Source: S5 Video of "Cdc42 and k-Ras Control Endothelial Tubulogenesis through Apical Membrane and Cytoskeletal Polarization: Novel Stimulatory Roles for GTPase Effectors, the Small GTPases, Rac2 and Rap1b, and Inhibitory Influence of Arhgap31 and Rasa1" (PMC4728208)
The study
The authors culture human umbilical vein endothelial cells (HUVECs) as single cells in three-dimensional collagen type I gels, knock down individual small GTPases, their effectors or GTPase-activating proteins (GAPs) with siRNA, and test what each one does in how the cells organise themselves in the gel.

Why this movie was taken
It belongs to a set of time-lapse movies comparing control siRNA with different knockdowns. Here the cells were treated with siRNA against Rasa1, a GAP that inactivates Ras. They were suspended in collagen in serum-free medium with defined growth factors (the 'Factors': SCF, IL-3, SDF-1alpha and FGF-2, with insulin). Single panel, greyscale transmitted light, 20X objective, inverted microscope; no fluorescent marker. Filming covers 72 h; the interval is not stated (many file frames are duplicates). Playback is 7.7 frames/s. No clock or scale bar is visible in the frames supplied. Cells lie at different depths, so many are out of focus.

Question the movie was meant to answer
How do endothelial cells with reduced Rasa1 behave in a 3D collagen gel over 72 h, and do they form multicellular structures or lumens, and if so, when?

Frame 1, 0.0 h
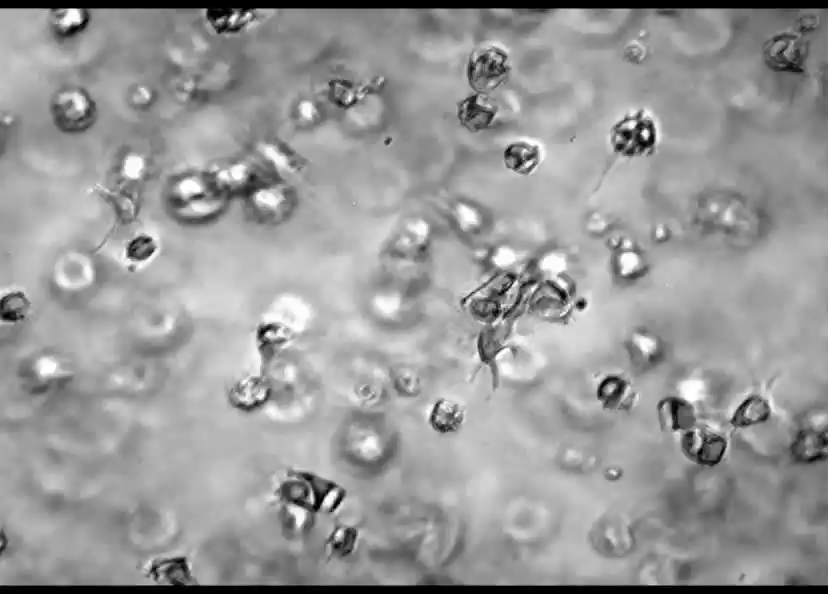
These endothelial cells, suspended singly in collagen I, have to build tubes from scratch. In other work with this kind of assay, they grip collagen mainly through integrin α2β1, then use Cdc42, Rac and Ras-family signalling to drive protrusion, vacuole formation and membrane trafficking. MT1-MMP cuts space in the matrix, and vacuoles fuse into lumens that neighbouring cells join. The supplied growth factors sustain this without serum. Rasa1 normally speeds GTP hydrolysis by Ras and so ends its signal; with less Rasa1, Ras should stay active longer. The experiment asks whether that releases a brake on lumen formation or disturbs assembly.

At the start of filming most cells are still round and separate, at many depths, but they are not inert. One cell extends a long, hair-thin process into the collagen, and a few others are already spindly or branched. Several cells are dark and angular around clear compartments, which are probably vacuoles or early lumens, although transmitted light cannot prove they are enclosed. In the central group, a few cells touch around such clear spaces, with one elongated cell reaching away from them. Chance seeding could explain the contact. This early morphogenesis suggests the cells had some time in the gel before filming began. No connected network exists yet.

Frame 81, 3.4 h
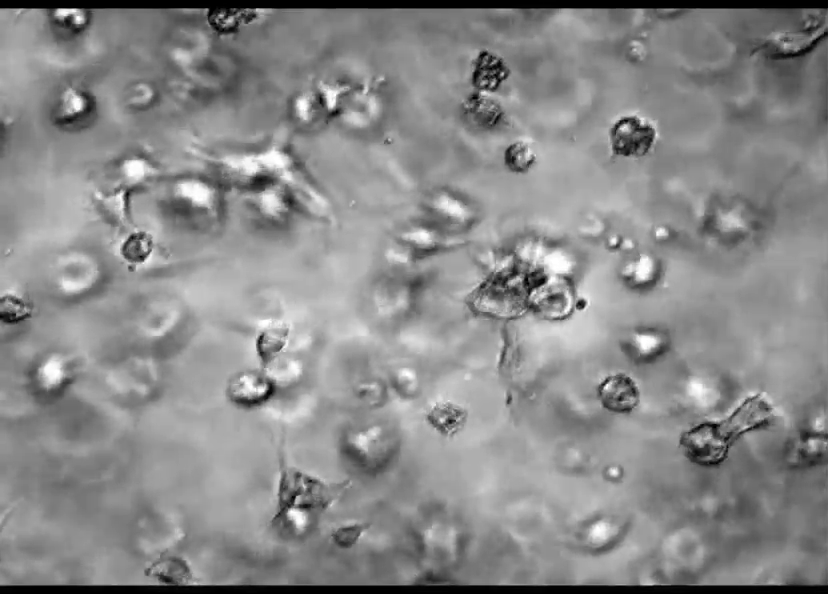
The cells are moving from rounded survival into active invasion, though unevenly. Below the central group, the elongated cell first broadens with ruffled edges, then draws out into a long, narrow process by about 2.8 h. The upper-left cluster grows spikes and stretches from about 2.2 h, and the cell at the lower left sends fine processes into the collagen. Protrusion followed by pulling against anchored collagen would explain this, probably through integrin, Rac/Cdc42 and actomyosin; prolonged Ras signalling might feed it, but without the control that remains a guess.

Contact is also reorganising cells: in the lower-right trio, two neighbours draw into one compact body by about 2.2 h, while the third stays attached and widens at its far end. Not every extension lasts, as the hair-thin process seen at the start is gone by 2.8 h. One upper cell shrinks into a dark, granular body, possibly dying.

Several clear compartments noted earlier fade within the first hour or two, so they were probably transient vacuoles or refraction, not stable lumens.

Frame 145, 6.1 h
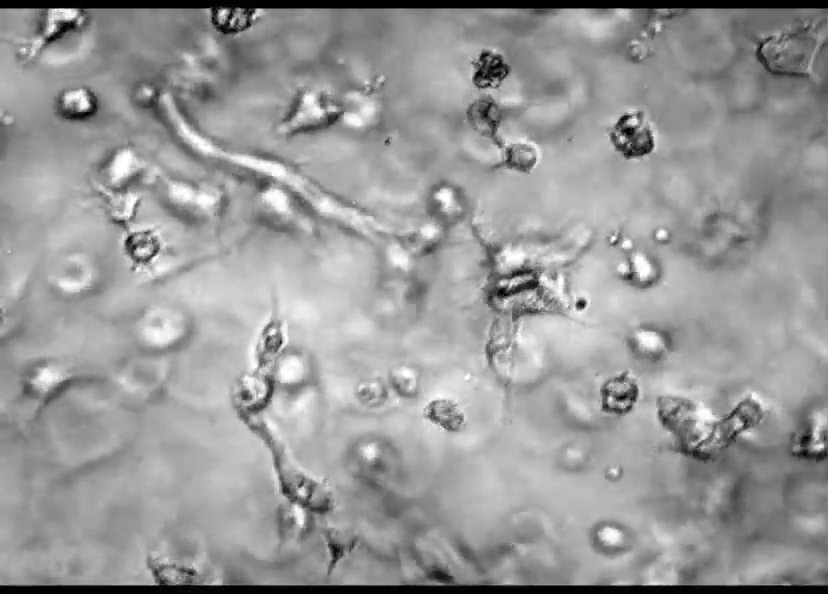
Separate cells are now joining into multicellular cords. The upper-left cluster extends at both ends, reaching the cells beside the central group by about 5.2 h. Between 5.6 and 6.1 h its branched, spiky parts resolve into one smooth, curved cord. That abrupt smoothing suggests cells aligning and pulling along a shared track, probably through actomyosin tension and cadherin junctions. The cord's bright core could be a lens effect, so it is not evidence of a lumen.

In the lower left, the spiky cell's upward process meets the rounded pair by about 5.6 h, then thickens into a chain. An upper cell probes sideways with a thin process from about 4.1 h that meets nothing, but a separate short neck joins it to its round neighbour by 5.8 h, so not every probe makes the contact. The granular body above stays inert, consistent with death.

The lower-right group shows sharp, dark-walled clear compartments from about 4.1 to 5.6 h, then loses them by 6.1 h as it spreads into lobes: if these were lumens or vacuoles, they were unstable. The upper-right cell's broad, clear interior, present from 4.3 h, lasts longer, but could be flat spreading.

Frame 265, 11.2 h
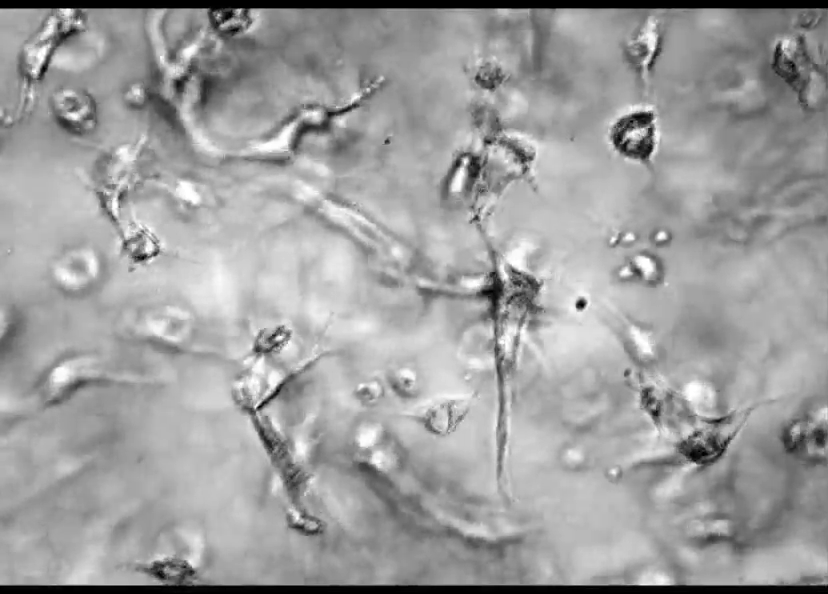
The cords are being rewired: endothelial cells trade contacts as fast as they make them. The long cord first gains a side branch to the spiky cell above it at about 7.8 h, while the central group sends a thin process to its near end, joined by 8.6 h. By 9.5 h the cord has parted mid-length. Its upper half curves toward the spiky cell; the other half stays tethered to the central group, then lengthens again by 11.2 h. Opposing actomyosin pull probably overcame a weak junction, though part of the cord could have left focus.

The central group drives a process downward, briefly forked at its tip as if sampling collagen, and the upper pair now bridges to this hub.

At the lower right, a round cell joins the group by about 8.6 h, but clear compartments there vanish again. The upper-right cell's clear interior is also lost by 11.2 h, so it was no stable lumen. The reformed half-cord shows parallel edges around a pale core, a possible but unproven lumen.

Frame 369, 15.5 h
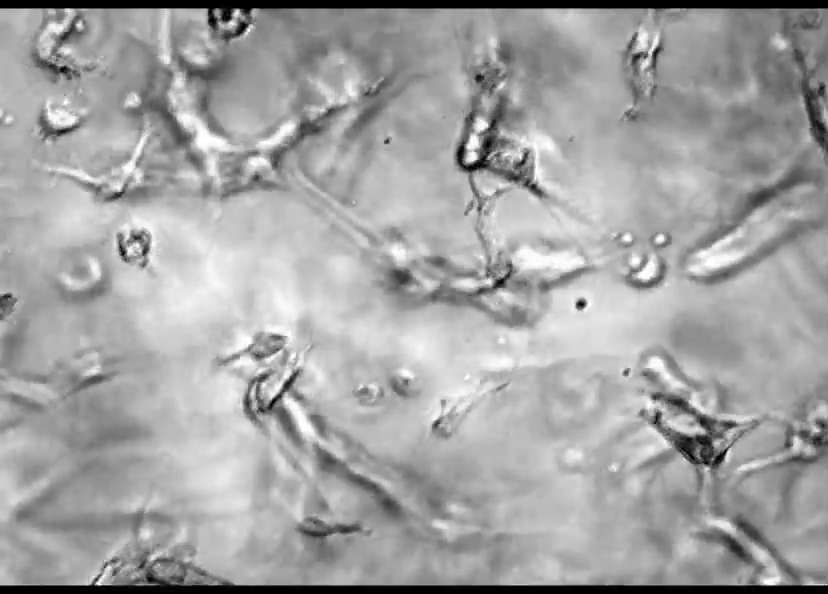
The endothelial cells are consolidating: they keep links that carry tension and withdraw unused ones. The broken long cord heals, its hub-tethered half reaching the upper half by about 12 h to form a continuous, branched cord by 12.6 h, so the earlier break was reversible. From 14.1 h cell material gathers near the hub while the stretch behind it thins, suggesting that cell bodies migrate along the cord.

The hub's long downward process first thins, then retracts between about 13.4 and 14.8 h, as the hub extends sideways instead. Failed adhesion at its tip, with actomyosin pulling it in, would explain this. Its thread to the upper pair survives.

Elsewhere, the lower-left chain loses one neighbour but joins a long cell below, and the lower-right group links downward by 14.8 h. At the far right, a broad, blunt-ended, tube-like structure with a pale core sharpens from 14.1 h. It is a stronger lumen candidate than earlier ones, though focus could mimic a cavity.

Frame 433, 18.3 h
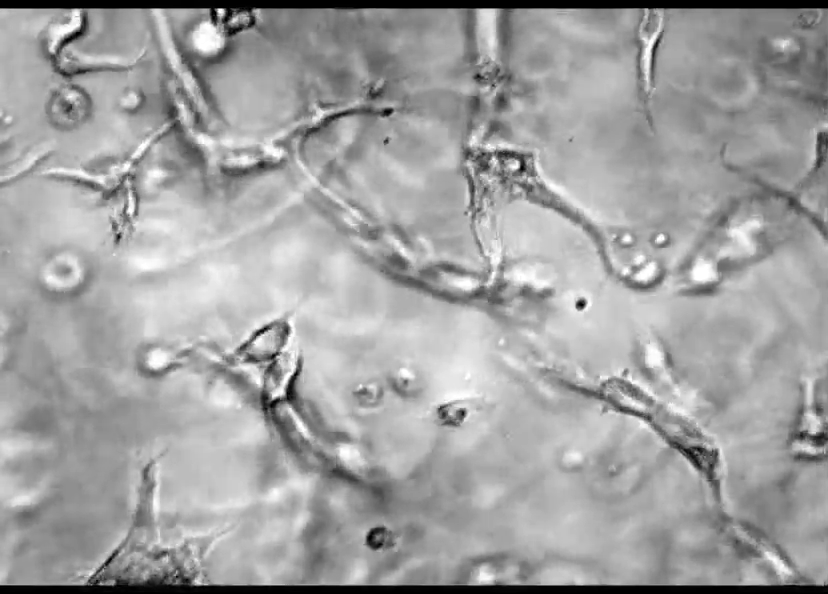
The endothelial cells are reallocating their contacts, trading short local links for longer aligned cords. The lower-right group shows this best: it pulls in its right-hand arm by about 15.8 h and narrows from an angular cluster into a spindle. The right-hand neighbour answers with a process that touches the group's base at 16.4–16.6 h, then lets go by 16.9 h. The freed group sends a leading process toward the hub, almost reaching it by 18.3 h. Releasing the sideways pull probably let actomyosin and adhesion polarise along one axis. A clear slit between two dark walls runs through the group at 15.6–16.4 h but closes by about 16.7 h, so it was another short-lived space. The upper pair thickens its thin thread into a sturdy arm reaching the round cells by 17.8 h, while the hub's own extension there shrinks back.

Recruitment and loss run together: a granular cell below the spiky cell moves up and joins it by 16.9 h, whereas the small cell below the lower-left chain rounds up alone. That chain merges its parallel strands and shortens.

The far-right lumen candidate becomes irregular from 16.9 h, weakening that reading, though it may have left focus. A dark-rimmed clear oval at the lower-left chain's upper end, persisting from about 17.4 h, could be a vacuole, an early lumen or a loop between processes.

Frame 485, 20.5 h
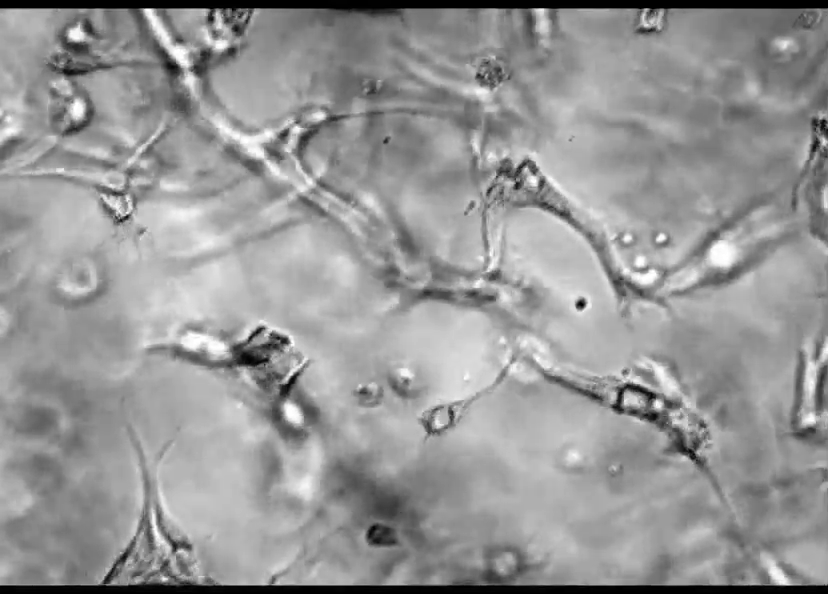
The endothelial cells are pulling their strongest track taut while still recruiting neighbours. The long cord keeps its bend until about 20.1 h, then by 20.5 h straightens into one broad strand toward the hub. That sudden change suggests a side attachment gave way under actomyosin tension. Its hub-side stretch shows parallel edges around a pale core from about 19.4 h, a possible lumen or just aligned cells. Its side branch now reaches the strand above the upper pair as a thin arch, while the thick column there fades, by retraction or leaving focus.

A small, compact cell beside the lower-right group sends out a thin process at 19.0 h and is connected to that group's leading tip by about 19.4 h, so its compact shape was a pause between protrusions. The darker cell that rounded up below the lower-left chain is a different one, and stays compact. The lower-right group withdraws its thick lower link, then regrows a thin one, and holds a dark-rimmed clear compartment from 19.7 h, a new vacuole or lumen candidate.

The lower-left chain's clear oval collapses at 19.0 h, partly reopens, then closes, so it was not a stable lumen.

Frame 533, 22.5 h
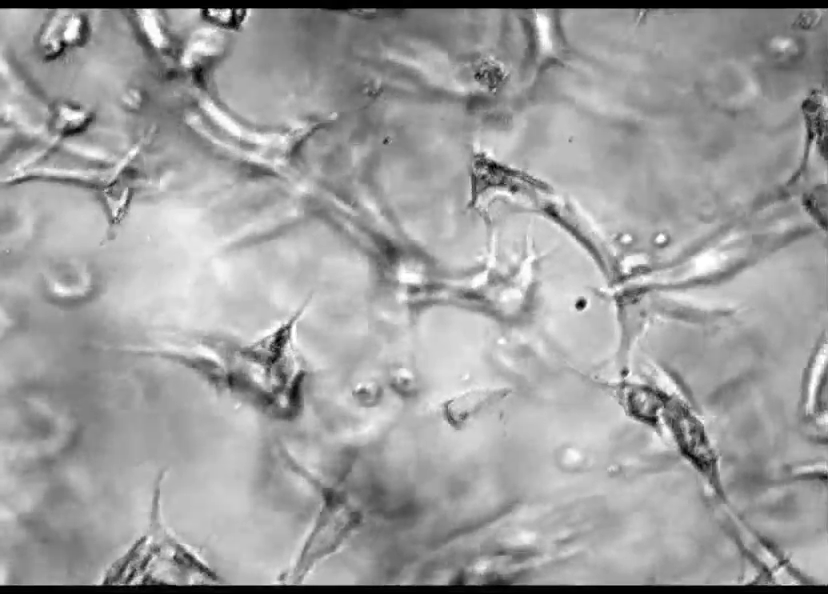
The endothelial cells are swapping partners again, and the lower-right group now joins the upper pair instead of the hub. Its leading tip lets go of the small recruited cell by about 21.1 h and pulls back. The upper pair's arm meanwhile sends a process downward, which touches the group at 21.1–21.5 h and thickens by 22.5 h, probably as adhesion and actomyosin reinforce the new contact. The long cord's thin arch breaks back to a short spur by about 21.5 h, while the hub's end sprouts finger-like protrusions, so its cells are still exploring.

The lower-left chain draws in its downward end and holds a new spike toward the cord from 21.1 h. Below it, a process reaches the compact dark body by 21.8 h, and an elongated, forked cell occupies that spot by 22.5 h.

The group's clear compartment distorts by 21.1 h; a rounder one appears by 22.5 h, so a stable lumen remains unproven.

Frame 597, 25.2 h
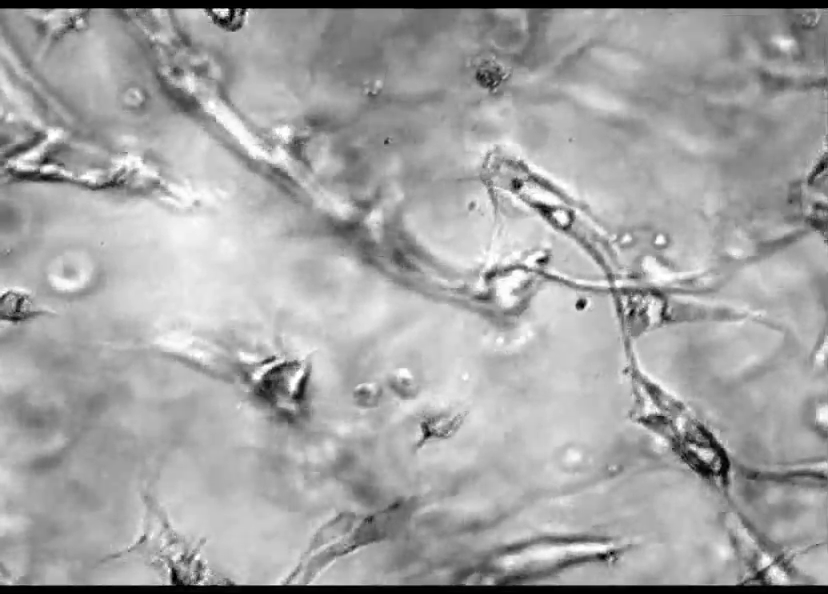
The endothelial cells have linked their two main assemblies: the hub at the end of the long cord now joins the upper pair's junction. Both sides are already pointing at each other by 23.2 h, the hub with spiky protrusions and the junction with a straight process. By 24.7 h a thin strand spans the gap, and it still holds at 25.2 h. Probably each side probed the collagen until tips met, then adhesion and actomyosin tension stabilised the contact. The cord's sharp corner also smooths into a curve and loses its downward thread, as expected if pull shifts toward the new partner.

The junction's link to the lower-right group narrows while a granular cell body gathers beside the junction, and the group gains a sideways link by 25.2 h. The lower-left chain withdraws its spike, and the small recruited cell keeps changing shape, alive but unattached.

Clear, dark-rimmed compartments appear inside the upper arm from 24.7 h and in the lower-right group at 25.2 h. They are plausible vacuoles or early lumens, but earlier ones collapsed, so persistence is the test.

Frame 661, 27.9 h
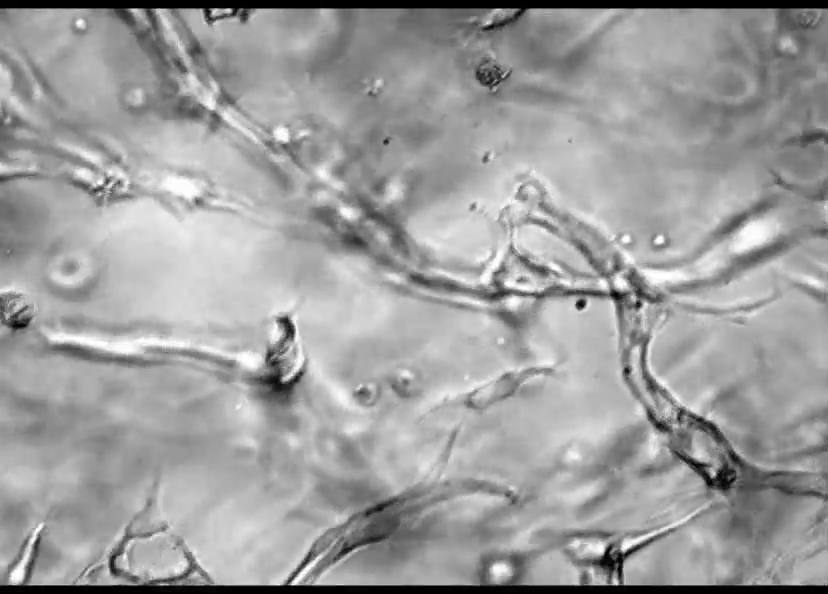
The endothelial cells are turning a thin tether into what looks like a tube, the best lumen candidate so far. The link from the junction to the lower-right group stays narrow until 26.5 h, then widens and by 27.4–27.9 h has two dark walls around a pale core that runs into the group's enlarged clear compartment. The granular cell beside the junction shrinks to a thin process meanwhile, so it probably moved into the link. Vacuole fusion and MT1-MMP-cleared matrix could then open a shared space, though two aligned cells could look similar.

The group sheds its downward link by 27.0 h, while the hub–junction strand and the junction's right-hand arm thicken. The upper arm's compartments collapse by 26.5 h, failing the persistence test.

The small unattached cell spreads and elongates, and a hub process approaches it by 27.9 h. The left spiky cell's tip nears the long cord, and the lower-left chain lengthens toward the compact dark body. At the bottom left, a spiky cell now surrounds a large clear space, possibly a new lumen or an open loop.

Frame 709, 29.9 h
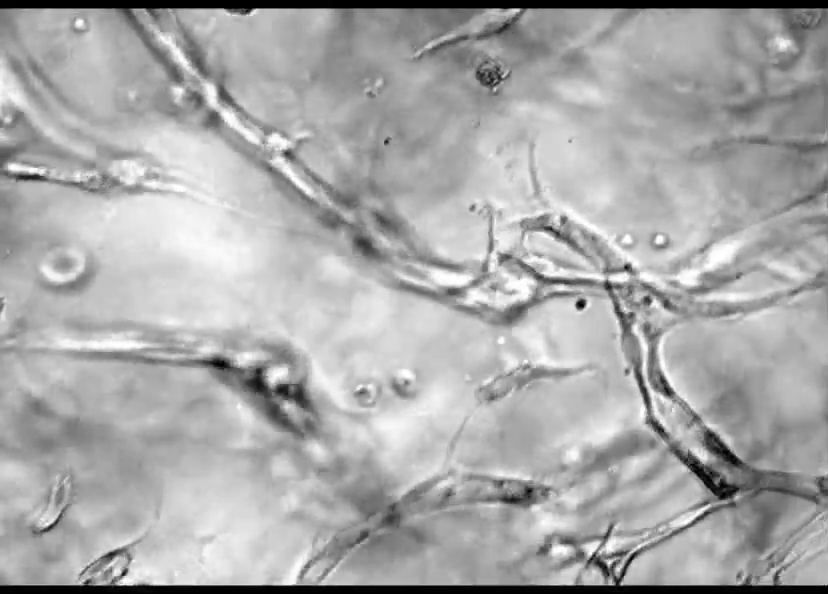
The endothelial cells are keeping the tube-like link open while continuing to test weaker contacts. Between the junction and the lower-right group, two dark walls still flank a pale core after about 2.5 h, and by 29.9 h they run nearly parallel through the group's former oval compartment. This strengthens the lumen reading, though continuity is unproven. At the link's upper end, cell material spreads into the angle with the right-hand arm, probably reinforcing the branch point. The bottom-left spiky cell's clear space, by contrast, collapses by 28.2 h.

The small free cell gains a partner: the cell below sends up a process that meets it by about 28.9 h, then thins into a strand, as if stretched. The lower-left chain extends a spike toward the cord at 28.2 h, withdraws it by 28.9 h, then turns its end downward. Failed adhesion followed by Rac/Cdc42-driven repolarisation could explain this. The hub broadens around a clear area by 29.9 h, too new to call a lumen.

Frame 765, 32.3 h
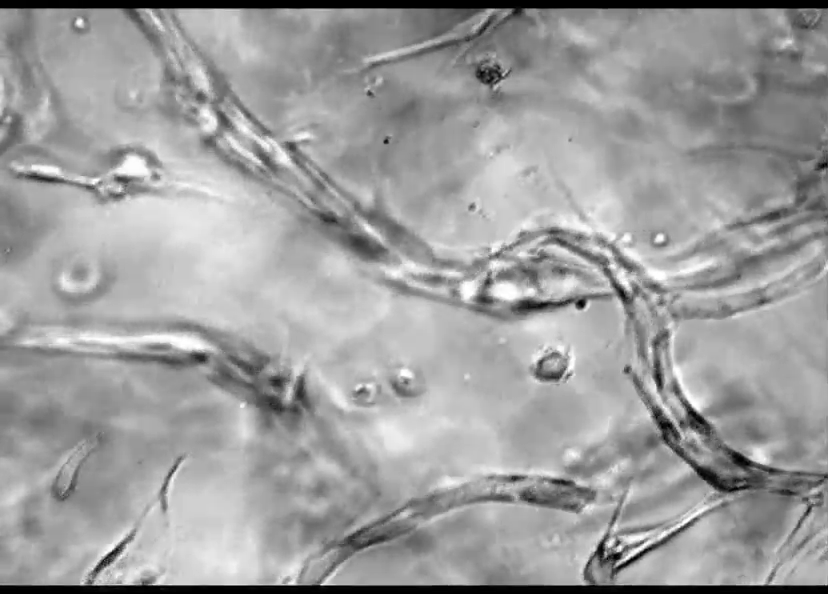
The endothelial cells are doubling their main connection and remodelling the tube-like link without severing it. The junction's free, hooked arm swings toward the hub and arches onto it by 31.9–32.3 h, above the existing strand. The clear space between them is therefore probably a gap enclosed by two strands, not a lumen.

In the link to the lower-right group, the outer wall on the hub side loses continuity: by 31.5 h its lower part ends in a free spike, while a strand from the junction slides past it. By 32.3 h the kink has relaxed into a smooth curve of overlapping strands. Cells sliding along one another under actomyosin tension would explain this, and it weakens the earlier reading of one continuous lumen.

The small free cell loses its tether by about 30.7 h, shortens, and is round by 31.5 h. This could be failed adhesion, entry into mitosis or early death. Its former partner extends a broad, blunt end, and the bottom-left cell sends up a long process.

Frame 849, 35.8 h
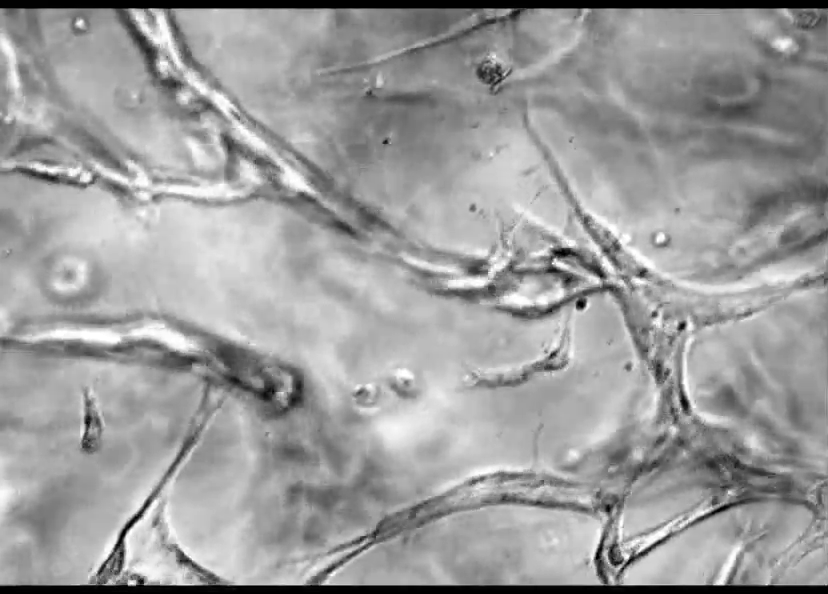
The endothelial cells are closing gaps between assemblies, and new side pull is reshaping the tube-like link. From about 34.1 h a thin process from the spiky cell below attaches to the link's bend. By 35.8 h the curve has straightened into a narrow stem ending in a spread, branched node. Actomyosin tension through the new contact would explain this. The pale core has largely gone, so the link's lumen has either collapsed or was only a gap between overlapping cells.

The broad, blunt-ended cell meets that spiky cell by 34.1–35.2 h. It shows a dark-rimmed clear compartment at 34.6 h that does not last, probably a transient vacuole. The left spiky cell rounds up, then extends and joins the long cord by 35.2 h, while the bottom-left cell's process reaches the lower-left chain by 35.8 h.

The small round cell was neither dying nor, visibly, dividing: it sends a process toward the hub from 32.9 h, then stretches the opposite way. The junction's arch over the hub breaks into hooked fingers, while its upward spike lengthens, suggesting renewed probing of the collagen.

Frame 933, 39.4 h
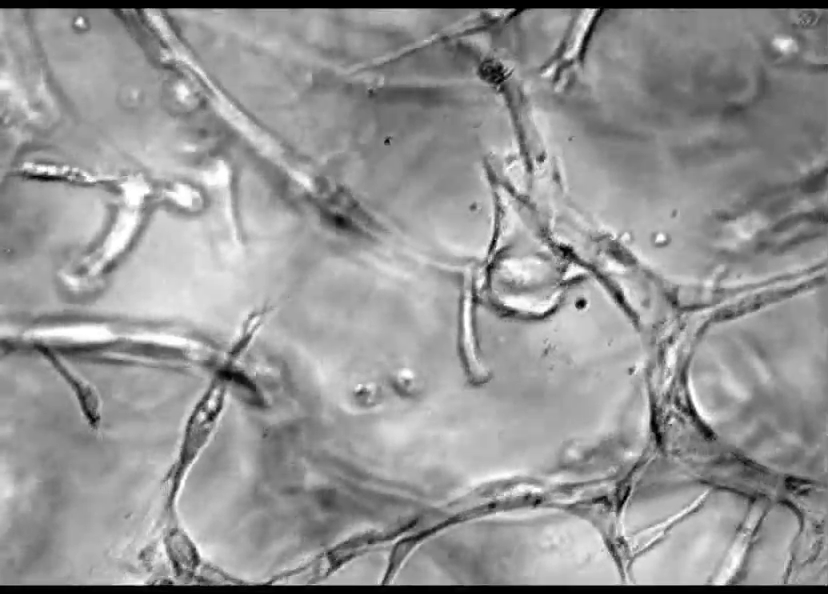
The endothelial cells are widening the main junction's trunk while extending the network up and down. The narrow stem toward the lower-right node broadens by 37.0 h and still has dark walls around a pale, granular core at 39.4 h, flaring smoothly into its branches. Cells probably moved in and spread along one track; a lumen is possible again, but overlapping cells could look similar. The junction's upward spike reaches the inert granular body by about 37.0 h, then thickens into a stalk.

The small free cell finally joins: it drops its process and compacts by 37.0 h, then grows a new process perpendicular to its former axis and meets the hub's end by about 38 h. From then on it hangs from the hub as a smooth rod, its far end still free, so it is a recruited cell on its way in, not a sprout of the hub. Below, the bottom-left cell connects with the formerly blunt-ended cell by 38.8 h, creating a long lower strand. Its upper process extends past the lower-left chain, so the contact I reported may be only a crossing at another depth.

Elsewhere the left branch loses the long cord by 37.6 h and becomes blunt-armed, while the cord thins near the hub, suggesting cells moved away or left focus.

